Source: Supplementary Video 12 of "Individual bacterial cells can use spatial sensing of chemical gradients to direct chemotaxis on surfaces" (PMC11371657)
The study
The authues use microfluidics, cell tracking and fluorescent reporters to study how Pseudomonas aeruginosa, moving on surfaces by type IV pili (twitching), senses chemical gradients.

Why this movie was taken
It is one of 16 fields of view, from three experiments, used to score stationary cells when a spatial gradient of succinate (a chemoattractant, 0 to 2 mM) is switched to the opposite direction. Cells are PAO1 ΔpilT expressing PilT-YFP, a fusion of the pilus retraction motor to yellow fluorescent protein. The YFP signal (white/grey) shows the cells and where PilT-YFP is within them. False-colour blue is a dye; in videos 10-16 it labels the medium containing succinate. The bottom arrow points towards increasing succinate. Single panel; flow runs from top to bottom. YFP was imaged about every 2.5 min; the printed clock runs from 0.0 to 75.0 min. The movie pauses at some point(s), so frames repeat. Scale bar 10 µm.

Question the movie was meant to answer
When the gradient direction is switched, does PilT-YFP distribution change in cells that are not moving, and is any change related to the gradient's direction?

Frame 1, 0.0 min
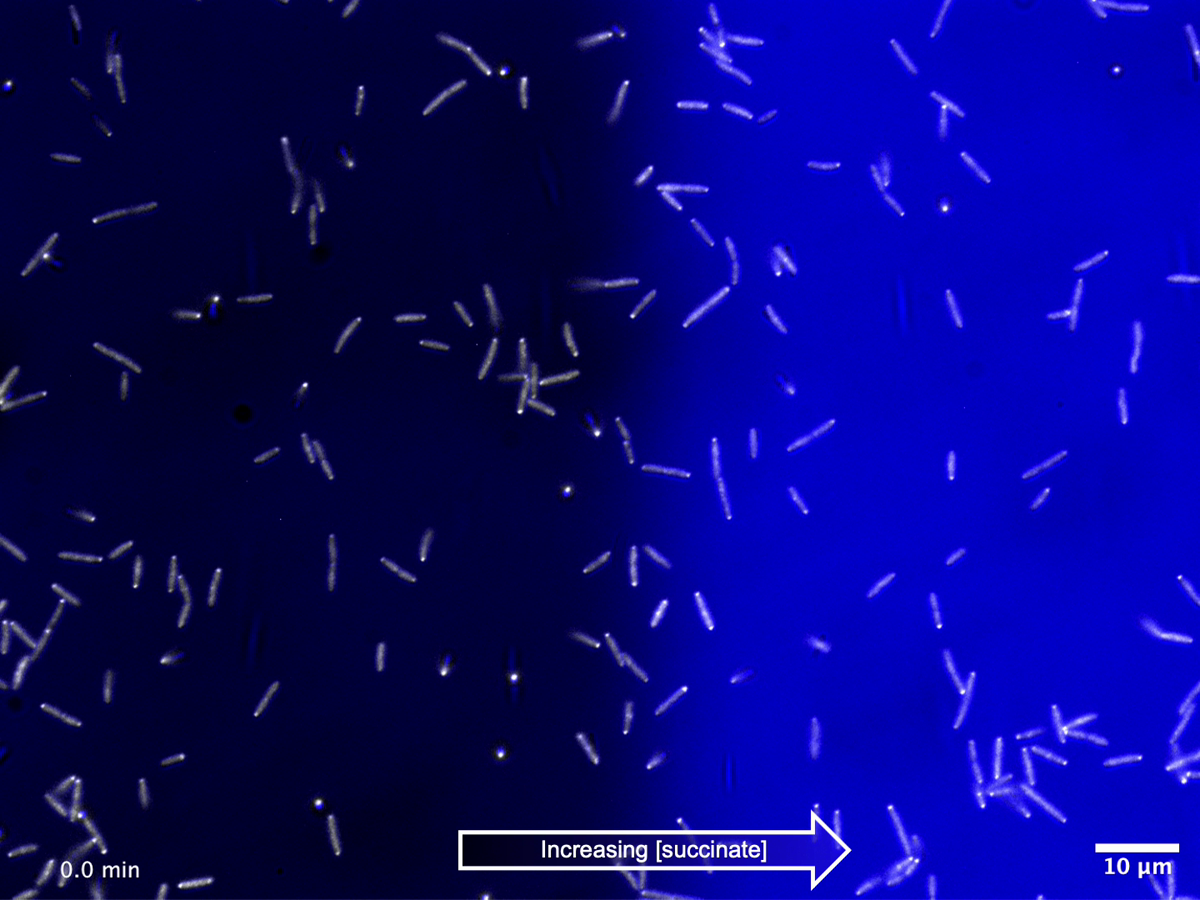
These are rod-shaped *P. aeruginosa* attached to a surface, where each cell can pull itself along with type IV pili. From other work, the ATPase PilB extends pili at the cell poles and PilT drives retraction; a pilus that has gripped the surface then drags the cell toward its tip. Which pole is active sets the direction of travel, and the Pil-Chp chemosensory system regulates pilus activity. PilT-YFP is the only PilT here, so its signal reports where the retraction motor sits, though not whether it is retracting.

Most cells hold a dim cytoplasmic pool of PilT-YFP plus polar spots, some at one pole and some at both, often unequal, so the motor is already polarised in part of the population. Cells showing only a compact bright spot are probably tilted or standing on one pole, which makes their polarity hard to score. A few rods are constricted or joined end to end, consistent with growth and division.

Succinate is high in the dyed stream and falls across a diffuse boundary, so only cells near that boundary experience a steep gradient; those farther away sit in nearly uniform medium. Poles carrying spots point in many directions, but of 18 flat, separate rods with clearly unequal poles, 15 are brighter at the pole facing more succinate. That may be a modest gradient bias already in place, or chance in one field. Reversing the gradient will test whether stationary cells move PilT between poles. One frame cannot show which cells are stationary.

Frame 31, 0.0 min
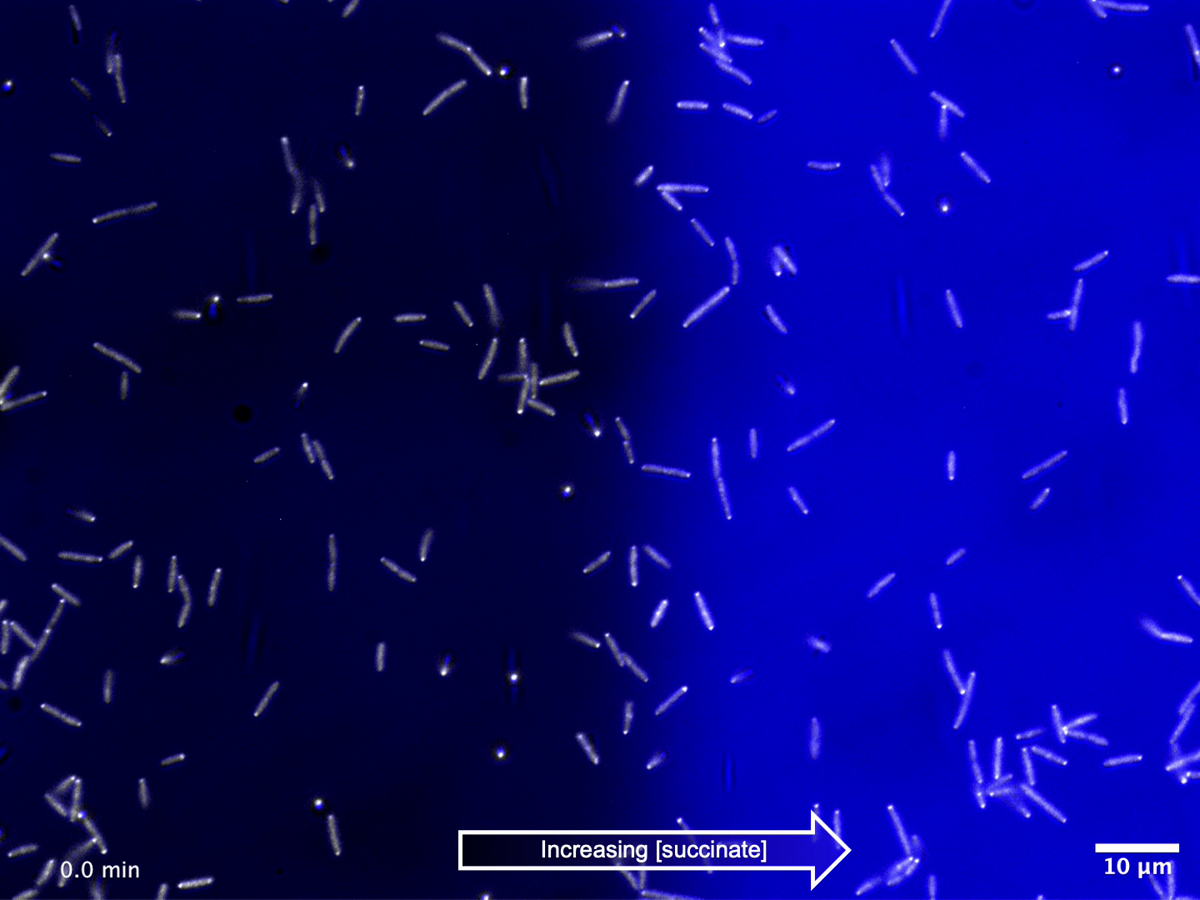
The bacteria have not moved on in time: the clock still reads 0.0 min, and every cell, polar PilT-YFP spot and the succinate boundary is unchanged because each exposure stays on screen until the next one, taken about 2.5 min later. This stillness therefore says nothing about which cells are stationary or how stable their PilT polarity is.

The image remains the baseline for the first gradient direction. Stationary cells and the steadiness of their polar spots can be judged only once the clock advances, and any response to the reversal has to exceed the spontaneous pole-to-pole changes seen before it.

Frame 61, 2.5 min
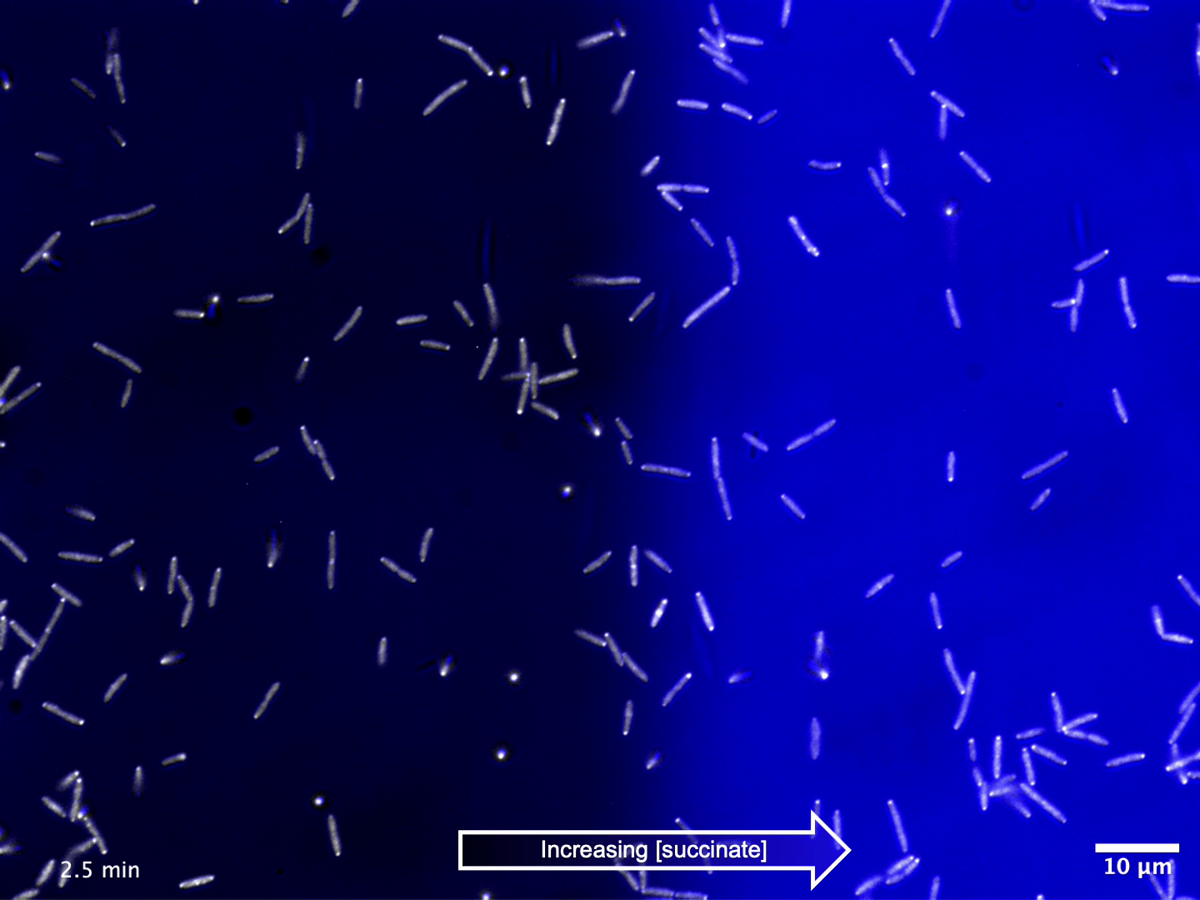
Most of the bacteria stayed attached in place over these first 2.5 minutes, so the population now has a set of candidate stationary cells. Many of them, including several in the cluster on the succinate-poor side of the boundary, keep PilT-YFP at the same pole, so their polarity can outlast one imaging interval. One rod at the boundary has a fainter polar spot than before, which could be spontaneous loss of PilT from that pole or a slight tilt.

A minority moved: some rods pivoted, a few partly lifted cells now lie flatter, and some cells vanished while others appeared. One tilted cell deep in succinate-poor medium shifted about 3 µm straight upstream with its bright pole in front. Flow cannot carry a cell that way, so pilus retraction at that pole is the likeliest cause. Passive tethered motion, detachment and landing could explain many of the other changes. Near the boundary, a constricted rod has opened into two separate daughters, so cells are still dividing.

The gradient keeps its original direction, so all of this is pre-reversal baseline. Among clearly asymmetric flat rods, most are still brighter at the up-gradient pole.

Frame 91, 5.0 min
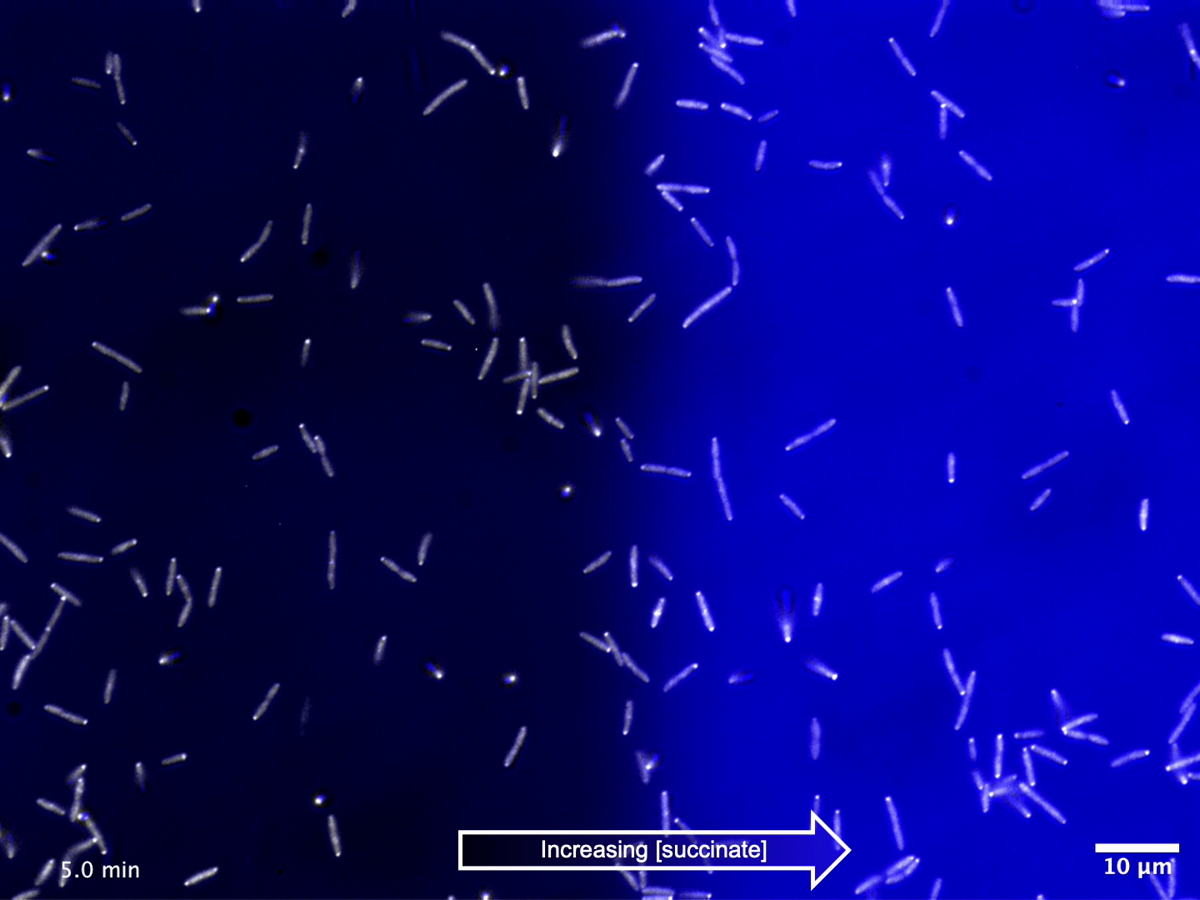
Most of the bacteria again stayed put, and many kept PilT-YFP at the same poles for a second interval. Near the boundary, for example, one oblique rod still has its spot at the pole facing up the gradient, while a neighbour keeps both polar spots. The succinate gradient has not reversed, so this persistence is further baseline for PilT polarity.

Attachment is more changeable in a minority. On the succinate-poor side, a compact bright spot has become a full-length rod, supporting the earlier idea that such spots are cells standing on one pole. Another rod has done the opposite: one end has blurred while the other stays bright, as if it is tipping up. That apparent polar asymmetry comes from tilt and should not be scored as PilT relocation.

A long rod far from the boundary has separated into two daughters. Several other cells left or appeared, probably through detachment and landing in the flow, though twitching cannot be excluded at this sampling.

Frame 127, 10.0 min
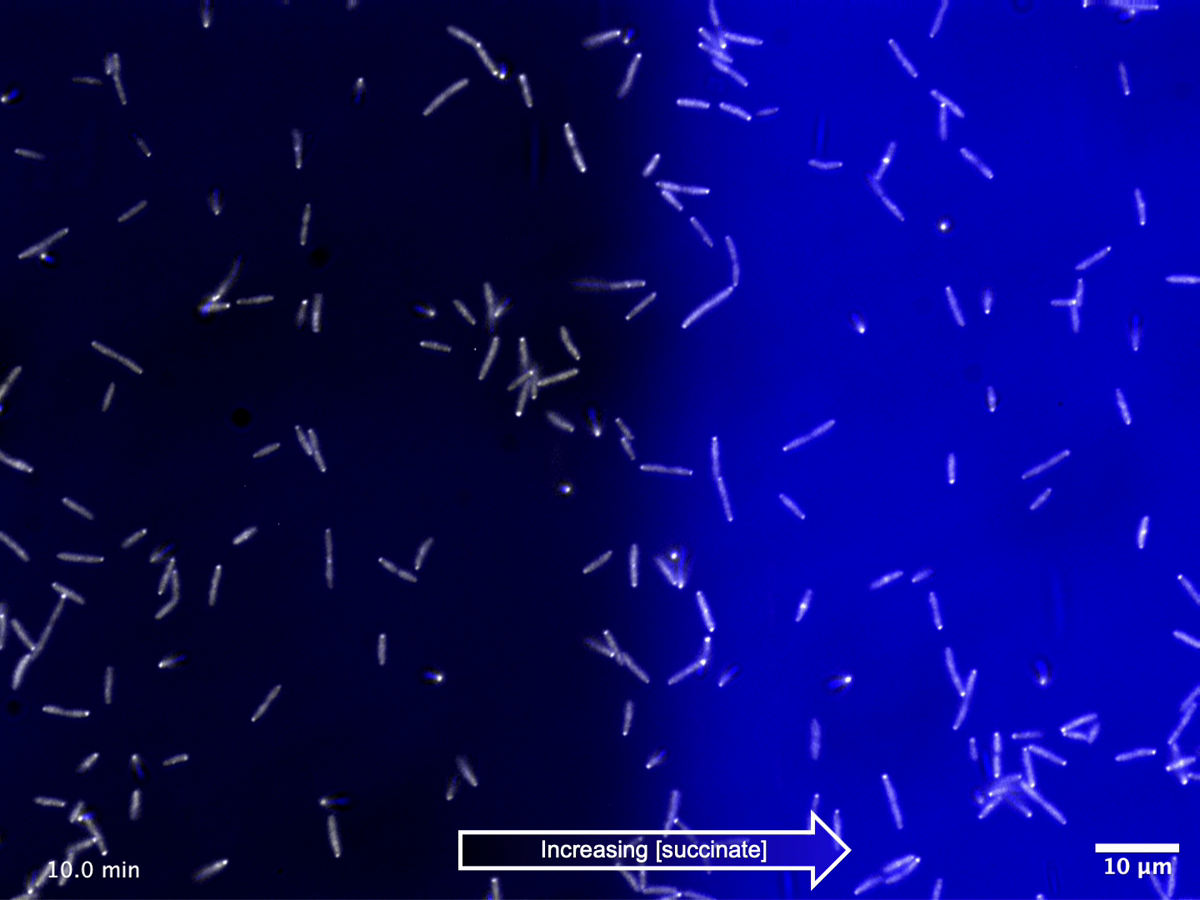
Most of the bacteria remain anchored, and in many of them PilT-YFP stays at the same pole through two more intervals: two neighbouring rods at the boundary keep their brighter spot at the downstream pole. Stable polarity in these cells now spans several sampling intervals. The gradient still has its original direction, so this remains baseline.

One cell is plainly twitching. The tilted cell that began moving upstream on the succinate-poor side keeps going at about 2 µm per interval and is now some 10 µm from its start, always with its bright PilT-YFP pole in front. Sustained travel against the flow is best explained by pili retracting at that pole, and it runs across the gradient rather than along it.

Contacts between cells are more changeable. By 7.5 min a second cell lies alongside an oblique rod at the boundary, doubling the bright poles there; by 10 min it has swung out, with the two cells still touching near one pole. Pilus pulling, flow around a tether or both could drive this pivot, and the extra spot belongs to a neighbour, not to relocated PilT. On the succinate-poor side, a tilted cell with one obvious bright end lies flat by 7.5 min and shows spots at both poles, so tilt can hide a second PilT site.

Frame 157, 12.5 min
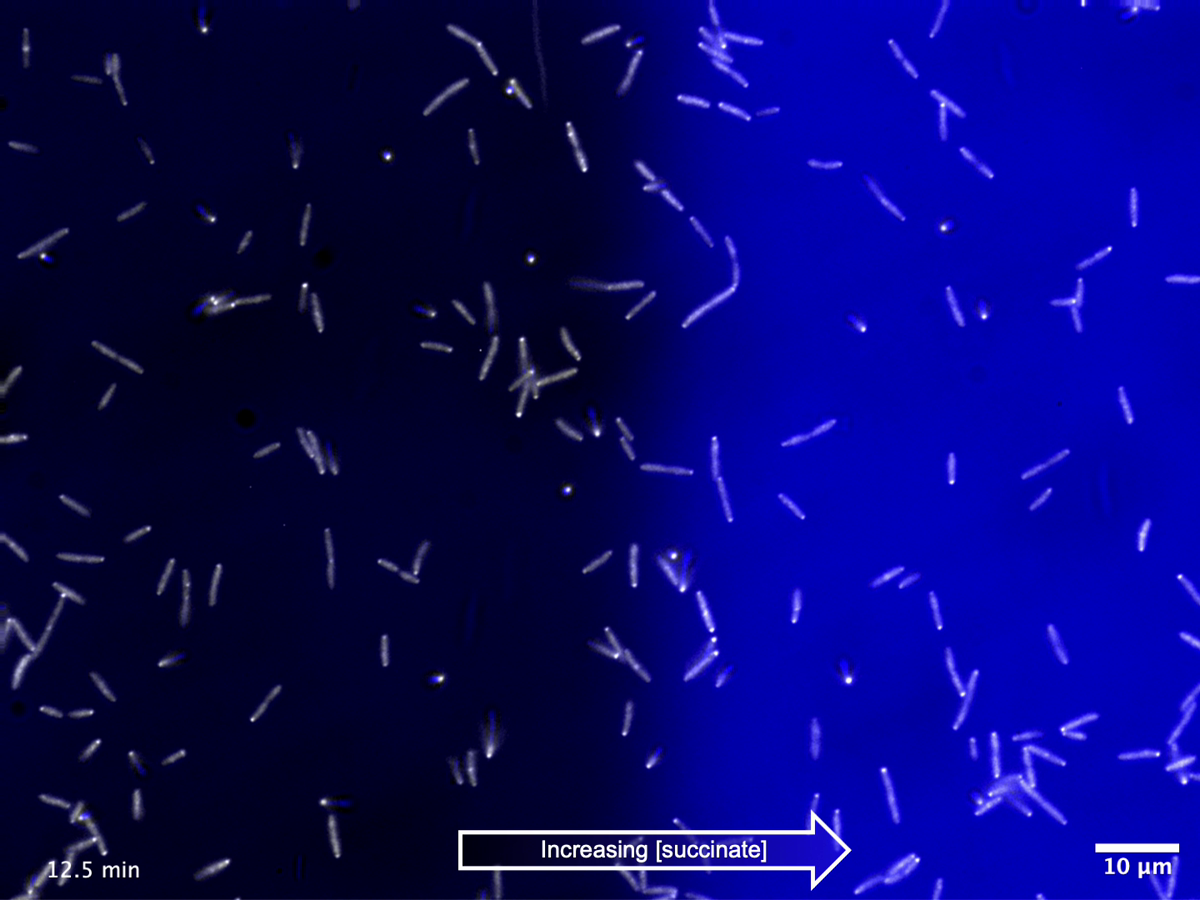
The population is still renewing itself and reshuffling its contacts under the original gradient, while most attached bacteria keep their polar PilT-YFP where it was. At the boundary, for example, the near-horizontal rod below the cluster and the long, paired rods downstream of it hold the same bright poles, adding to the pre-reversal baseline.

Far into the succinate-poor side, one rod has separated into two short daughters. Division matters for scoring because each daughter inherits one old pole and builds one new pole, so its PilT asymmetry can change without any chemotactic response.

Elsewhere, a bent rod has straightened and separated from its neighbour, and the touching cells at the boundary now form an oblique chain. Some cells disappear and others appear on both sides, including one rod of a V-shaped pair in succinate-rich medium. Pilus pulling, flow and detachment remain possible causes; none of these changes shows a shared direction along the gradient.

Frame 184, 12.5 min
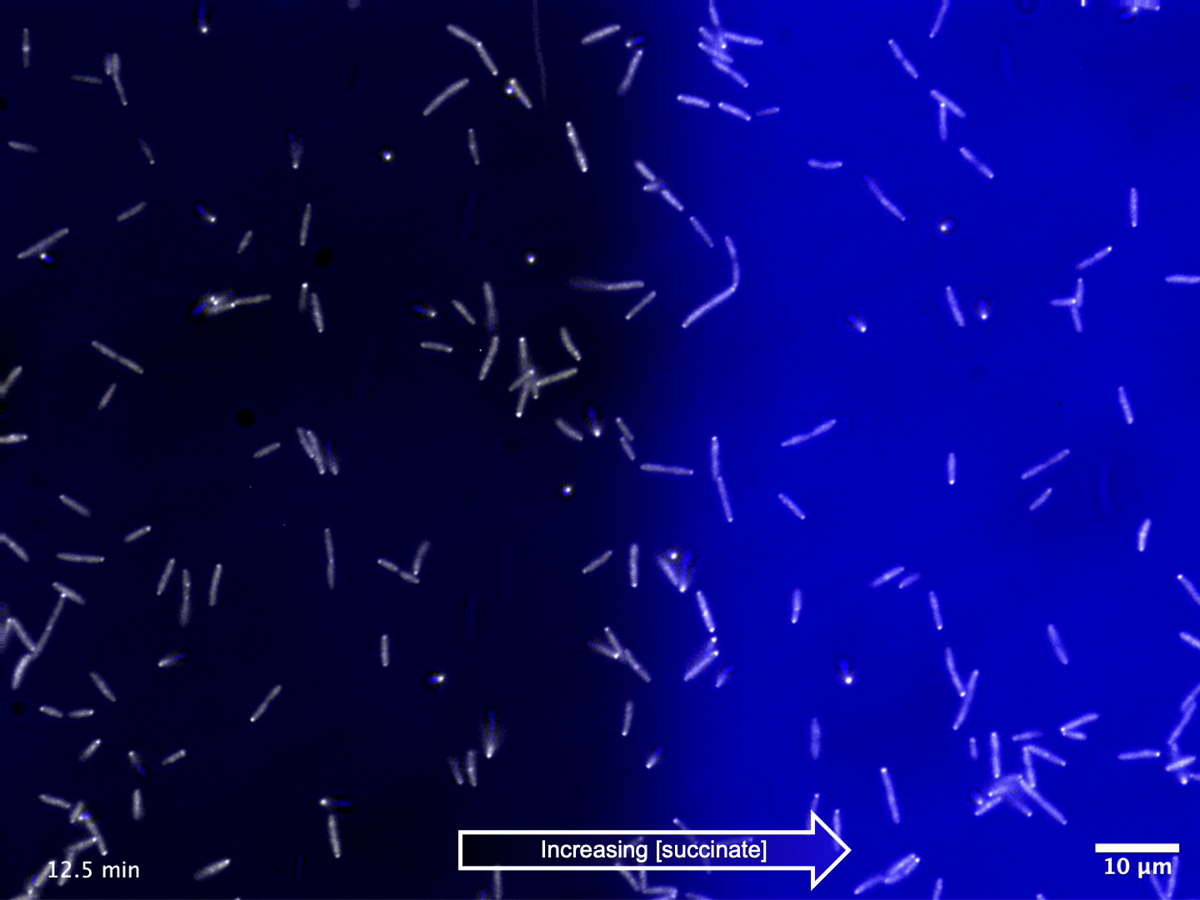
The bacteria have not advanced in time: the clock still reads 12.5 min, and every cell, polar PilT-YFP spot and the succinate boundary is unchanged, because the same exposure is still on screen. This stillness adds nothing to the evidence for stable polarity.

The gradient still has its original direction. At this point the stationary cells near the boundary hold PilT at one pole or both, with no obvious shared orientation along the gradient. If these cells sense the gradient across their own length, a reversal would swap which pole of each cell meets more succinate without the cell having to move. A response would then appear as PilT-YFP leaving one pole and gathering at the other in cells that stay flat and undivided, more often than in the preceding 12.5 minutes.

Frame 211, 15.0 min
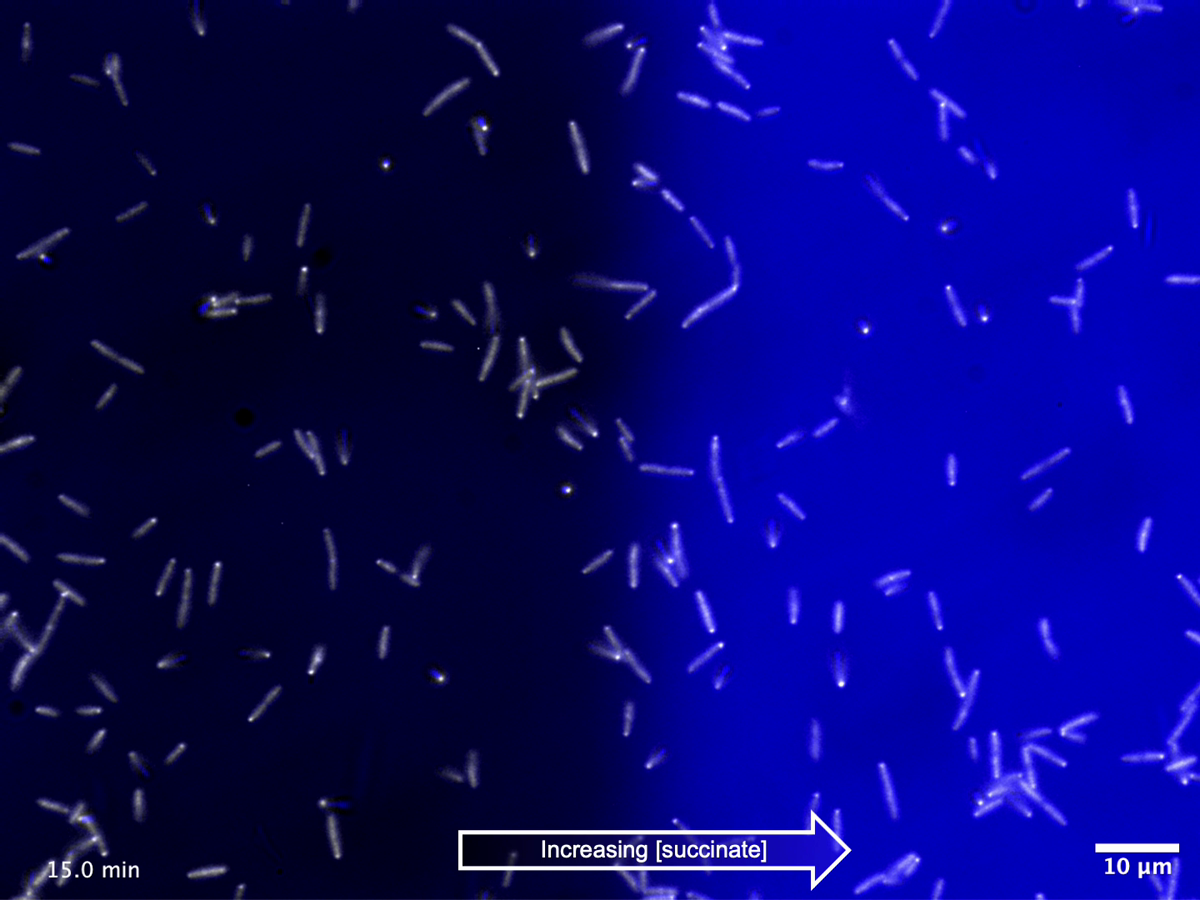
The gradient keeps its original direction: succinate still rises the same way and its boundary is in the same place, so this interval extends the baseline. Most attached bacteria keep their PilT-YFP polarity, including the near-horizontal rod and the long paired rods by the boundary, and a rod just below them that still has its brightest spot at the downstream pole.

The clearest change is growth: in succinate-rich medium, a long oblique rod has separated into two short daughters with a gap between them, leaving each with a newly made pole.

Attachment is also changing. In the boundary cluster, a cell seen nearly end-on is replaced by a more extended rod, probably the same cell tipping over, while a fan-shaped, tethered-looking cell on the succinate-poor side has gone. Flow-driven tilting and detachment could explain both without any PilT relocation.

